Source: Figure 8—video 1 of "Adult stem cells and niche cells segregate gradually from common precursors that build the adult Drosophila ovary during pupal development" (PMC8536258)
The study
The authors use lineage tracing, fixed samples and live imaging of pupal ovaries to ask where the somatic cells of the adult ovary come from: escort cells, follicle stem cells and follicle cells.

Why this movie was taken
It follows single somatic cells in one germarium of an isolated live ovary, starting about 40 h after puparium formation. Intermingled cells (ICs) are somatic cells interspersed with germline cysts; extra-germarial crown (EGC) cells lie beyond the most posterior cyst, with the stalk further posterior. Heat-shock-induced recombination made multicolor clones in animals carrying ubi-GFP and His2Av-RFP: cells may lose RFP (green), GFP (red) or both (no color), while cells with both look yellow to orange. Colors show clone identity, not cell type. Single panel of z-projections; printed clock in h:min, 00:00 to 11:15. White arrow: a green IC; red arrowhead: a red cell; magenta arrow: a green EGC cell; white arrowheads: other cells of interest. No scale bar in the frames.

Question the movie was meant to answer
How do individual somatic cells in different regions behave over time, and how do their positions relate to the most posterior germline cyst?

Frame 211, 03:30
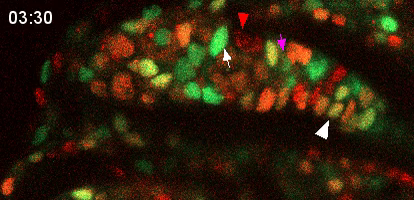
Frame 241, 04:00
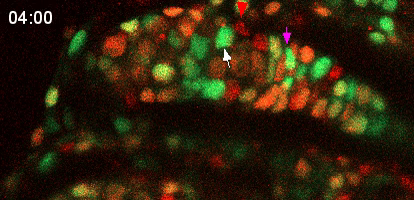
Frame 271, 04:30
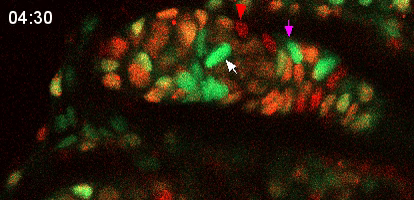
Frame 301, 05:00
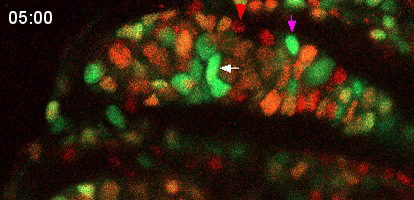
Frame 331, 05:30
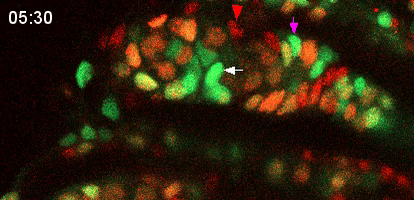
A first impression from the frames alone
The last cyst seems to pass cells by extending its rear while its front stays nearly fixed. Frames: the IC and RFP-only cell keep nearly the same axial position in the field after the first hours, while the marked EGC cell lies farther posterior. The space between RFP-only and EGC cells roughly doubles by about 06:00, then stops lengthening. EGC nuclei that were stacked across the column increasingly lie along both walls, and the column broadens. Inference: overtaking here may be posterior expansion of a cyst into an opening EGC rather than translation of a fixed-size cyst past migrating somatic cells. It appears as a phase followed by a plateau, not steady flow. Other work reports the most posterior cyst entering the EGC with a surrounding monolayer later (PMC13291918), so this may be an early step.

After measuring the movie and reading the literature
The last egg cyst slides, then lengthens
In one fly pupal ovary, the last germ-cell cyst appears to slide backward past its neighbours during the hours named, its front moving too, and to lengthen mainly at the rear only later, so stretching from a fixed front is not supported for those hours.

The decisive test, a germline membrane outline in 3D, cannot be run on this movie. What follows uses proxies in one germarium, so N is 1 cyst.

As the first egg chamber prepares to form in the pupal fly ovary, the most posterior germline cyst passes the somatic cells around it and enters the extra-germarial crown (EGC). The first reader proposed that its rear extends while its front stays fixed, between 3:30 and 6:00.

The marker gap is real. It grows from 30 px at 0:30 to 61 px at 6:00 and then plateaus, a 1.6-fold rise within the named window, with only about 3 px of neighbouring drift. But the gap is not the cyst: the red cell starts behind the cyst and ends in front of it, so the gap must grow as the cyst goes by.

Measured on the cyst, the front moves. The edge of the green intermingled-cell band advances 13-29 px in 12 of 12 settings. Independently of that edge, dim cyst-like nuclei move posteriorly at front, middle and rear in 26 of 27 settings; by time point, p is 0.057 for the median and 0.043 for the front-most nucleus. In the authors' outlines, front and rear advance 8.1 and 8.7 um from 0:00 to 4:45.

Several results limit this. The front proxy steps backward before the window and outruns the rear within it. Nuclear spread depends on settings, so rigid sliding at constant length is not shown. Between the 4:45 and 7:15 outlines the front does not advance, so the reader's fixed-front phase may begin before 6:00.

That later phase is the part worth keeping. After the window the rear proxy moves more than the front in 12 of 12 settings, and the outlines lengthen from 11 to 16-20 um after height has fallen from 23 to about 16 um. A lens becoming round is one reading; growth and rotation remain untested.

At 48 h the painted cyst in the one other movie measured moves bodily, but its length is too noisy to test extension.

The source paper already reports posterior movement past intermingled cells into the EGC. It describes lens-to-round change in adult cysts and draws the second pupal cyst becoming longer and rounder at 60 h. What I did not find stated is the order in this first cyst, sliding then lengthening. It is a modest lead from one germarium.

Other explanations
1. First reader's fixed-front extension during 3:30-6:00. For: marker gap rises; drawn front does not advance between 4:45 and 7:15; nuclear spread grows in some settings. Against: front proxy 12/12, nuclei 26/27, outlines to 4:45. The red cell is not the front. 0.15 for the whole window; 0.4 for a phase starting about 5-6 h.
2. Volume growth. For: last outline area 244 um2 is largest. Against: area 198, 187, 151, 214, 211, 244 um2 shows no steady rise, height falls. No volume is available. 0.25 as main cause of later lengthening.
3. Rotation of a lens relative to the projection. For: ICs circle, z-planes change, area dips at 4:45. Not testable without z. 0.25 for later lengthening.
4. Somatic movement or drift alone. Drift about 3 px and red arrowhead 6 px of a 23 px rise. 0.1 as sole cause; red-cell anterior movement contributes.
5. Front-proxy artefact from ICs moving. Partly real, but the nuclei test does not use that edge. 0.2.

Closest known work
Nearest: PMC8536258 (source, opened). Same: this very cyst passing ICs into the EGC, outlined at six times; adult cysts described as lens-shaped (2b) then round (3), and the second pupal cyst rounding up at about 60 h, with matching outlines. Left as new: only the front/rear timing in the first pupal cyst, and the order sliding then lengthening, in 1 germarium.
PMC13291918 (opened, passages): cyst moves into the EGC and stalk at about 56 h as cells move anteriorly over it into a monolayer; no front or length data in the passages read.
PMC13535104 (opened, passages): lineage study, stalk cells may feed the terminal follicle; no cyst-shape dynamics in the passages read.

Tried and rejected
Germarium width from thresholded outlines: broken by dark gaps. Axial kymograph: showed a red edge near 230 px that looks static, which is against my reading, but it mixes ICs, EGC and cyst along one band. Single-time-point nuclear means: noisy, so pooled and then tested by time point. Outline ellipsoid volumes (1704-3092 um3): depth unknown, not used. Painted cyst length in Fig. 9-video 1: too noisy. My earlier statement that nuclear spread is unchanged held for the default setting only and is withdrawn.

